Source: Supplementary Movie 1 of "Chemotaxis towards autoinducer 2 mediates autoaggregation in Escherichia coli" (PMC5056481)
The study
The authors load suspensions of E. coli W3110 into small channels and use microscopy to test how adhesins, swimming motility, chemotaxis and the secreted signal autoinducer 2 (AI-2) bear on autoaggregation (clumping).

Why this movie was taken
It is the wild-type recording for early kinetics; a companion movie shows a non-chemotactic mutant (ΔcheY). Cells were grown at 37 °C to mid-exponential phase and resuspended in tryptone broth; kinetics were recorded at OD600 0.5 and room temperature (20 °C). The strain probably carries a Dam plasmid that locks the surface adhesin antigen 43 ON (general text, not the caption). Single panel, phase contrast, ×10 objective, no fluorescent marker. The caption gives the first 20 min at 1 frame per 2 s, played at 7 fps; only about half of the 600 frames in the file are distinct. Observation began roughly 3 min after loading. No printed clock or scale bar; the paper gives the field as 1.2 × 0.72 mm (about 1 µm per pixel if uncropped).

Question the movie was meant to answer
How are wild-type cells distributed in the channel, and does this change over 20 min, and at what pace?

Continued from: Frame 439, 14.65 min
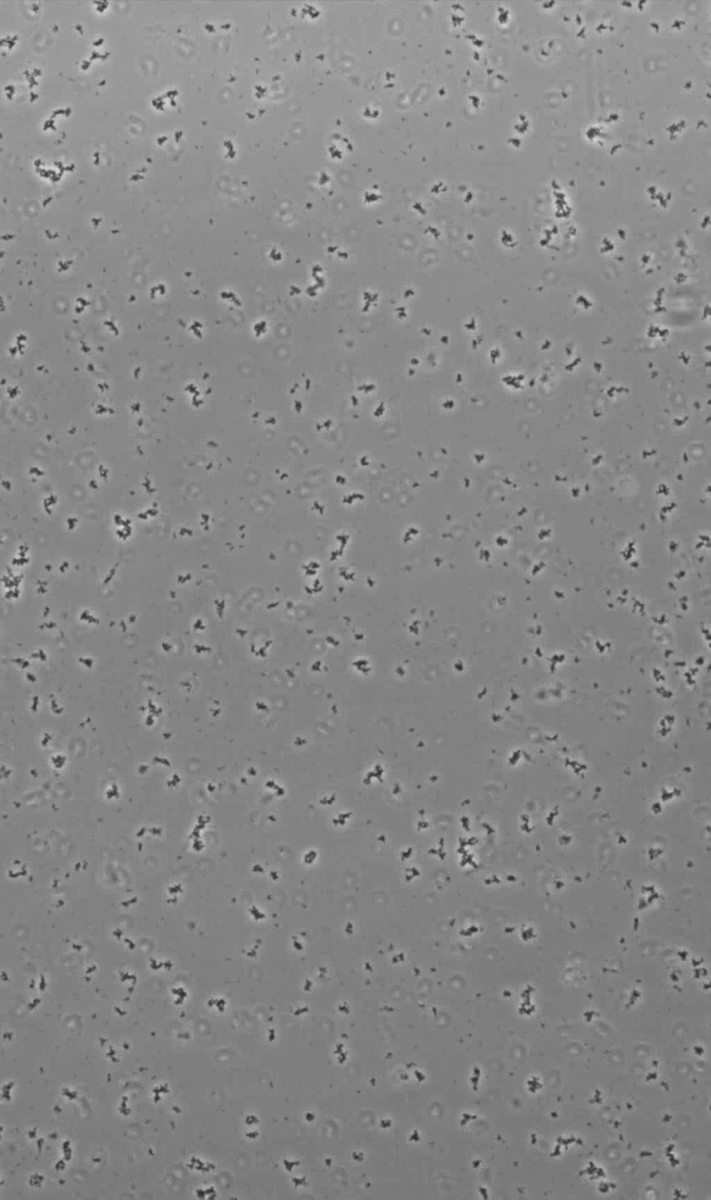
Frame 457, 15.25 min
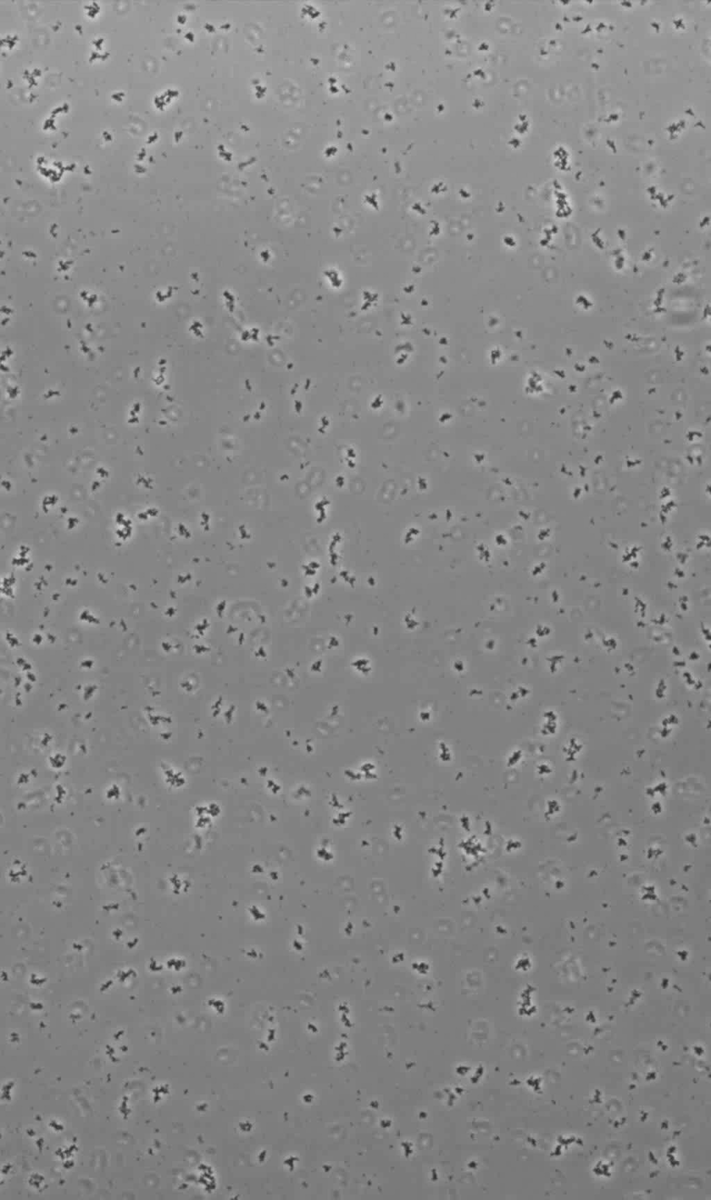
Aggregates are still meeting faster than they unite, with capture now most likely where a mobile cluster stays beside a settled one. Just above the tall aggregate, a lobed cluster compacts and drifts roughly 30 µm toward it, slowing after about 14.95 min, but a gap remains. The tall body hardly moves, so adhesion to the channel floor probably anchors it.

Below, a cluster at another height closes on a sharply focused one until, by 15.25 min, they look like one body. This could be a new antigen 43-bonded merger or an overlap in depth.

Other contacts fail: a row of clusters beside the tall aggregate lines up by 14.95 min and is gone about 6 s later. On the left, an elongated aggregate shortens into a compact one, again suggesting flexible bonds. The lower-right core persists, with separate satellites. Gathering remains local and reversible, so flagella-driven motion or stirred flow suffices, and AI-2 attraction stays unproven.

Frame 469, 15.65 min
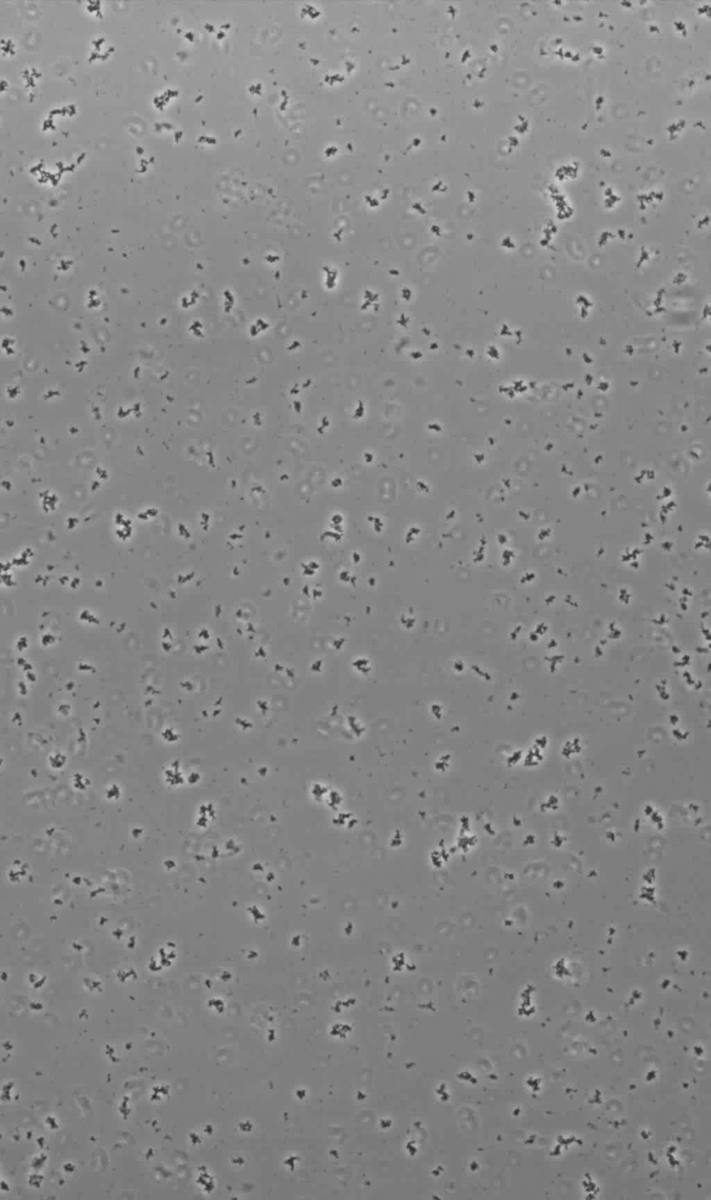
Aggregates are meeting neighbours at several settled cores at once, though most contacts are still too brief to count as capture. The lower-right branched core, which earlier held its satellites apart, has closed up with the column beside it by 15.65 min. The lobed cluster above the tall aggregate reaches its tip at about 15.45 min and forms one continuous chain with it for some 8 s, but by 15.65 min it is already curling away. To the left of the lower-right core, a compact cluster reaches a short chain by about 15.4 min after travelling some 20 µm in 8 s. A second group then meets the chain from the other side by 15.5 min, and the assembly folds up.

Such speeds again exceed diffusion and suggest flagellar pulling or stirred flow, with antigen 43 probably holding whatever touches for long enough. Yet the contacts are only seconds old, and some fail: lower down, two clusters joined by about 15.45 min and parted again by 15.65 min. Convergence at several separate sites is compatible with local AI-2 attraction, but chance encounters among mobile clusters could also produce it.

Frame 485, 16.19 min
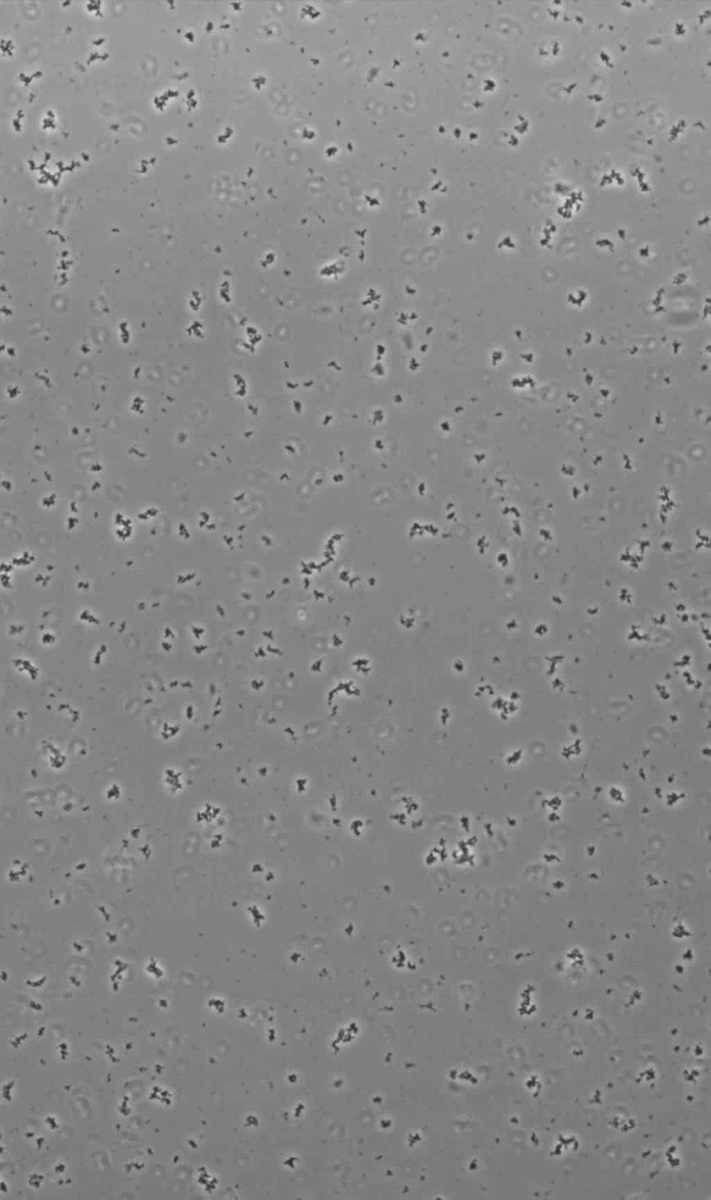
Aggregates are pulling apart as well as joining. Low and right of centre, a branched multilobed body divides: from about 15.9 min its upper lobes stretch away and blur, probably lifting off, while a small remnant stays almost in place. By 16.2 min what is probably the detached group is back in focus, lobed and some 50 µm from the remnant. Its lobes seem to hold each other better than they held the remnant, perhaps because few antigen 43 bonds bridged that junction and flagellar pull or stirred flow broke it.

The chain that had gained two neighbours also loosens into separate groups, and the cluster that had touched the tall upper-right aggregate's tip leaves it by about 15.8 min. Yet at the field's centre two clusters draw together over the interval and end as one elongated body, touching or nearly so. The tall aggregate itself starts to move: a blurred cluster reaches its tip from the side at about 16.05 min, and its upper part then leans over while its foot stays in place, as though something pulls on the free end. Mergers and splits side by side explain the slow net coarsening, without resolving AI-2's role.

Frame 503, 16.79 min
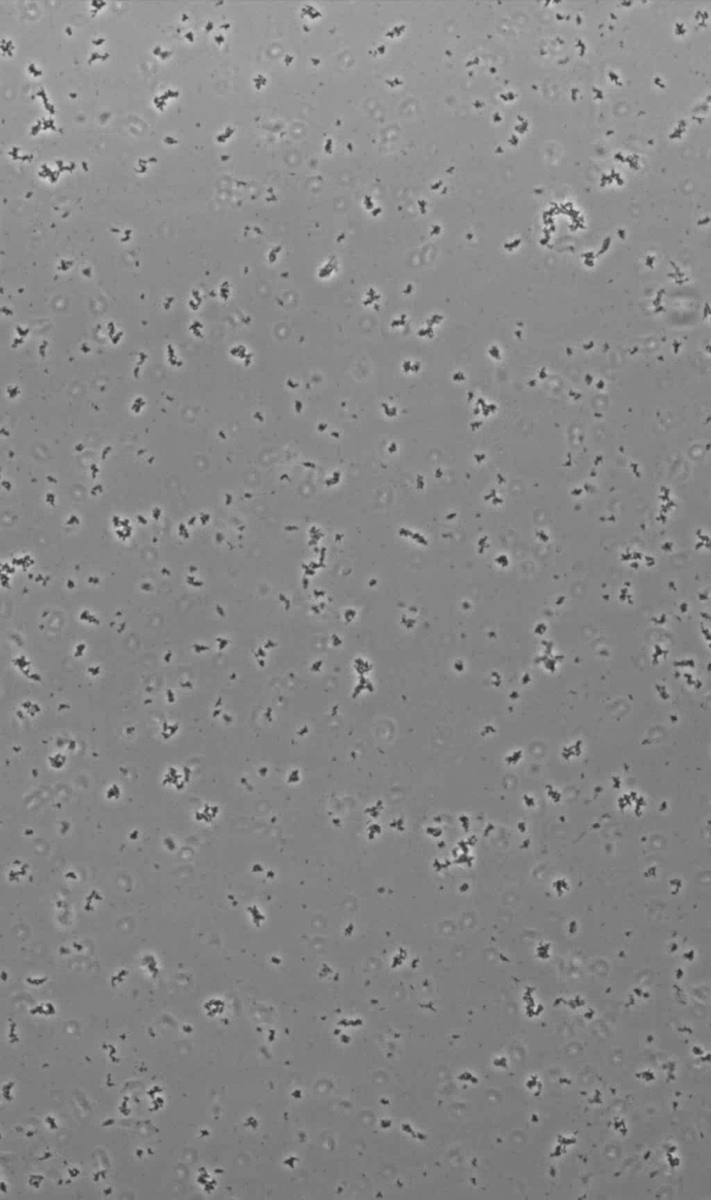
Three neighbours fuse into the largest aggregate yet. In the upper right, the tall aggregate lets go of its foothold at about 16.25 min and swings across in one piece, while the smaller settled cluster below it stays put. A blurred cluster beside them comes into focus, and by 16.42 min it bridges the other two, so together they form an arch roughly 40 µm across. Connected area rises from about 230 to nearly 400 µm². The arch keeps its form and place for the next 20 s. Antigen 43 probably secures the new junctions; flagellar pull or stirred flow probably swung the pieces into contact.

Just below the field's centre, a small cluster and a hook-shaped one join by 16.29 min and remain one body for the next 30 s, tightening as the lower part refolds. Holding together this long fits several antigen 43 contacts forming after collision better than a chance overlap in depth.

The central union I reported last time is weaker than it looked: its upper lobe swings away by about 16.4 min, leaving a segmented column with small gaps. At the upper left, mobile clusters form a chain above a settled one but remain separate. Many small bodies persist, so net coarsening is slight and AI-2's role stays open.

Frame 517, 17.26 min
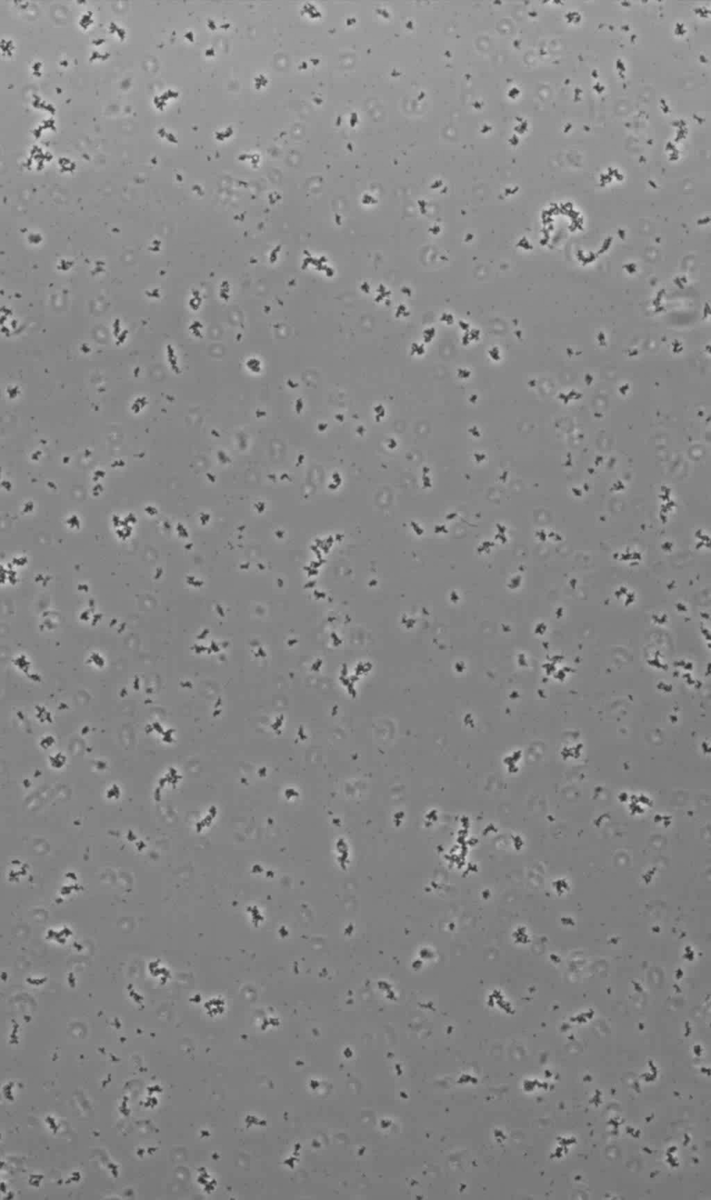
Mobile aggregates are still bringing neighbours together, while established ones persist by bending. In the upper right of centre, a branched cluster compacts, loosens by 16.96 min, then shifts roughly 70 µm toward several clusters that move much less. By 17.26 min they form an arc about 80 µm across. Flagellar pull or stirred flow could deliver it at some 3 µm/s, far beyond diffusion, but gaps remain, so antigen 43 has probably not bound the whole group.

Low and right of centre, the large branched body swings up against a small settled cluster by about 16.9 min and stays joined as one tall branched column, perhaps tethered there by fresh antigen 43 contacts. Up and left of the arc, a compact body unfolds after 17.02 min and swings round within about 15 s, as one piece and nearly in place, again suggesting hinge-like bonds. The upper-right arch hardly changes.

The merger below the field's centre opens into a forked shape but stays whole, now about a minute old, which strengthens the case for adhesion. The segmented column above it closes most of its gaps, so its loosening was partly reversible. Local gathering leaves AI-2's role open.

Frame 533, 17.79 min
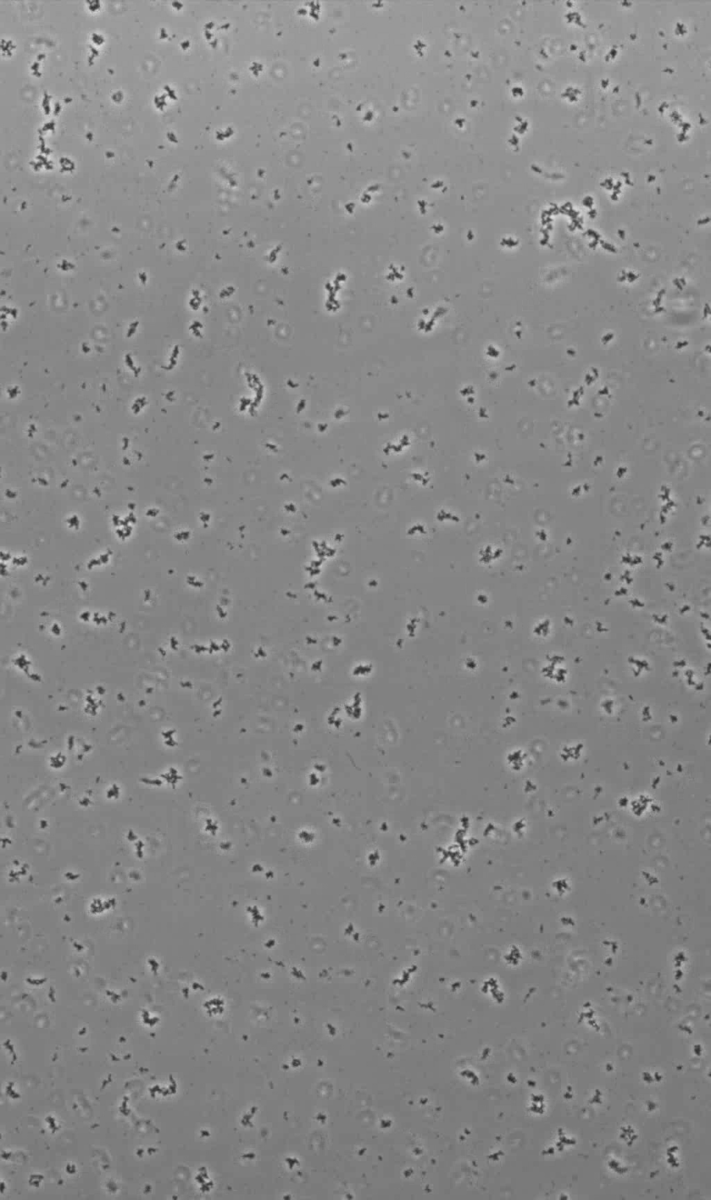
Clusters are still gathering and dispersing, but a few encounters yield larger bodies. The arc I reported loosens within about 10 s: one group drifts off toward the upper-right arch and blurs as it changes height, while the two remaining neighbours draw into a single elongated body by 17.53 min and stay together. So most of the arc was probably never bonded, as its gaps suggested.

To its left, the compact body unfolds by 17.36 min. A second cluster, about 55 µm away until 17.63 min, closes on it within 4 s, and by 17.79 min they look like one crescent almost 50 µm long. Flagellar pull or stirred flow probably brought them together, but whether antigen 43 holds them is untested after so few seconds. A branched cluster above swings upright by 17.53 min, then stays put.

The arch keeps its place while an elongated neighbour comes to touch or nearly touch it. The forked merger below the field's centre breaks at 17.69 min, nearly a minute and a half after it formed: its upper lobe stays in place, and the larger part swings free and is itself in two pieces by 17.79 min. Adhesion that survived bending for that long can still give way at a weak junction. AI-2's role stays open.

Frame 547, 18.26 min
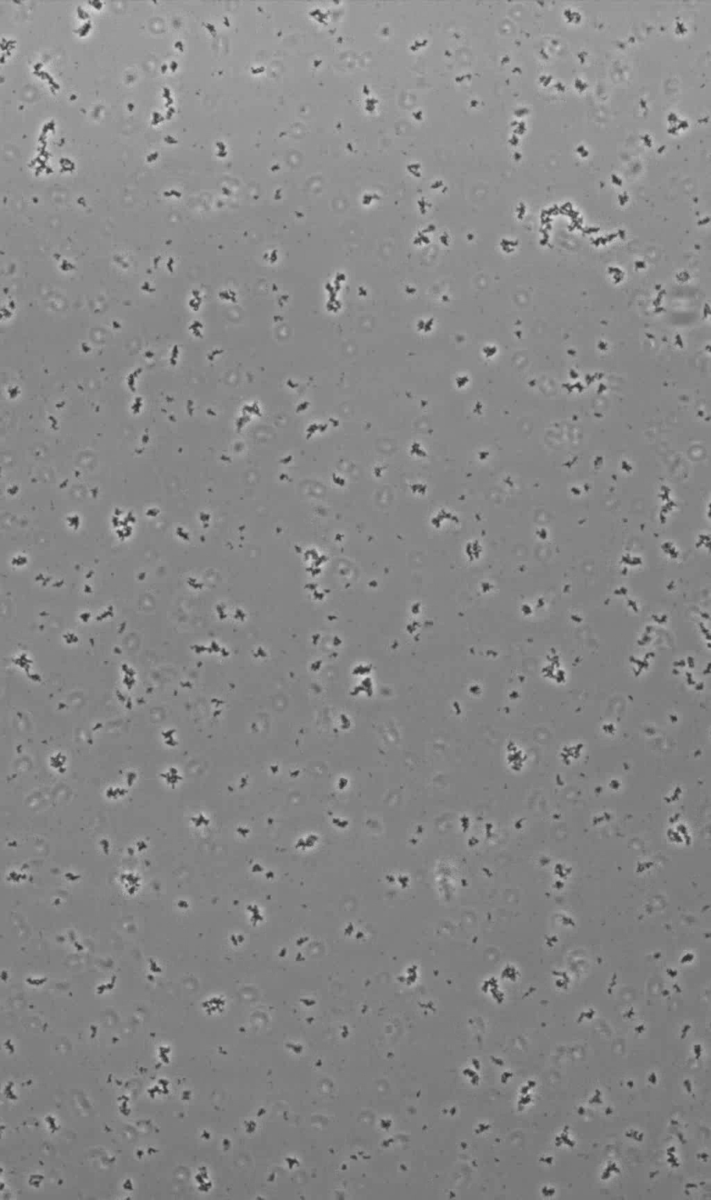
Aggregates are exchanging members, and even the large branched body low and right of centre is not permanently settled. It stretches obliquely and breaks from the small cluster that had held its upper end for about a minute by 17.96 min, compacts by 18.09 min, then blurs and shifts about 30 µm as it leaves focus. The small neighbours above stay in place. Flagellar pull or stirred flow may have lifted it off the channel floor largely as one piece; its disappearance from focus is not disaggregation.

Below the field's centre, the larger fragment of the broken fork swings back by about 18.1 min beneath the lobe it had left and stays touching or nearly so, while a small remnant remains apart. The crescent folds into a knot by 17.96 min and reopens, but by 18.26 min it is a smaller body, with a possibly released piece nearby.

The arch persists and seems to gain cells. Its elongated neighbour swings away by 17.86 min, but a rod-shaped group is end-on against its right arm by about 18.06 min and lies in line with it afterwards, with a mobile lobed cluster at the outer end, favouring capture through antigen 43. Gains and losses nearly balance, and AI-2's role stays open.

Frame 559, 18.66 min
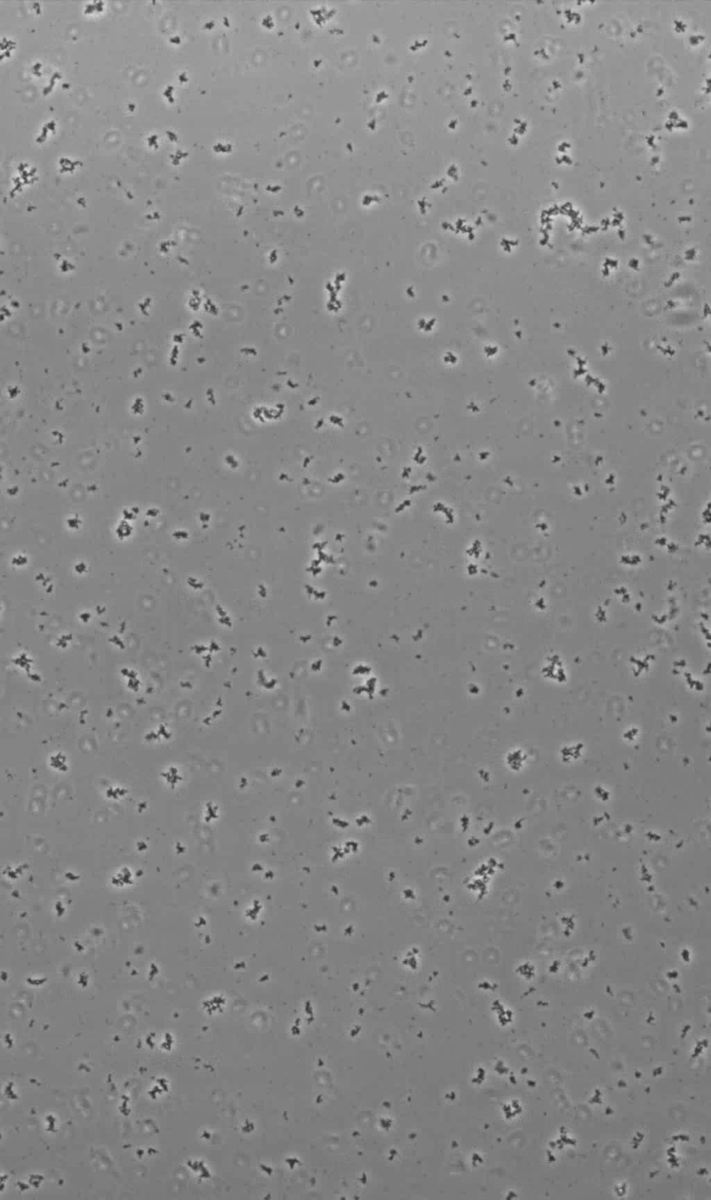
The large branched body low and right of centre has probably returned from another height as one piece, which supports last note's view that its loss from focus was not disaggregation. It sharpens by 18.33 min, stretches to nearly 50 µm by 18.46 min, then swings round and shortens by 18.66 min, staying within about 30 µm. Flagellar pull or stirred flow, perhaps with settling, could carry it down. Enough antigen 43 contacts probably survived the trip to hold its lobes while they pivoted.

Below it, two close neighbours part: the larger hardly moves until 18.60 min, then shifts about 20 µm in 4 s, leaving the smaller behind, so their closeness was not a durable bond.

The arch keeps its place, and the rod-shaped group on its right arm stays fixed there throughout, raising the connected area from about 400 to 480 µm² and strengthening the case for capture. The lobed cluster at the rod's outer end swings around it, leaving and returning, so it is loosely held at best. The fragment that rejoined its old partner below the field's centre also remains. Small bodies are still scattered everywhere, so net coarsening is slight and AI-2's role stays open.

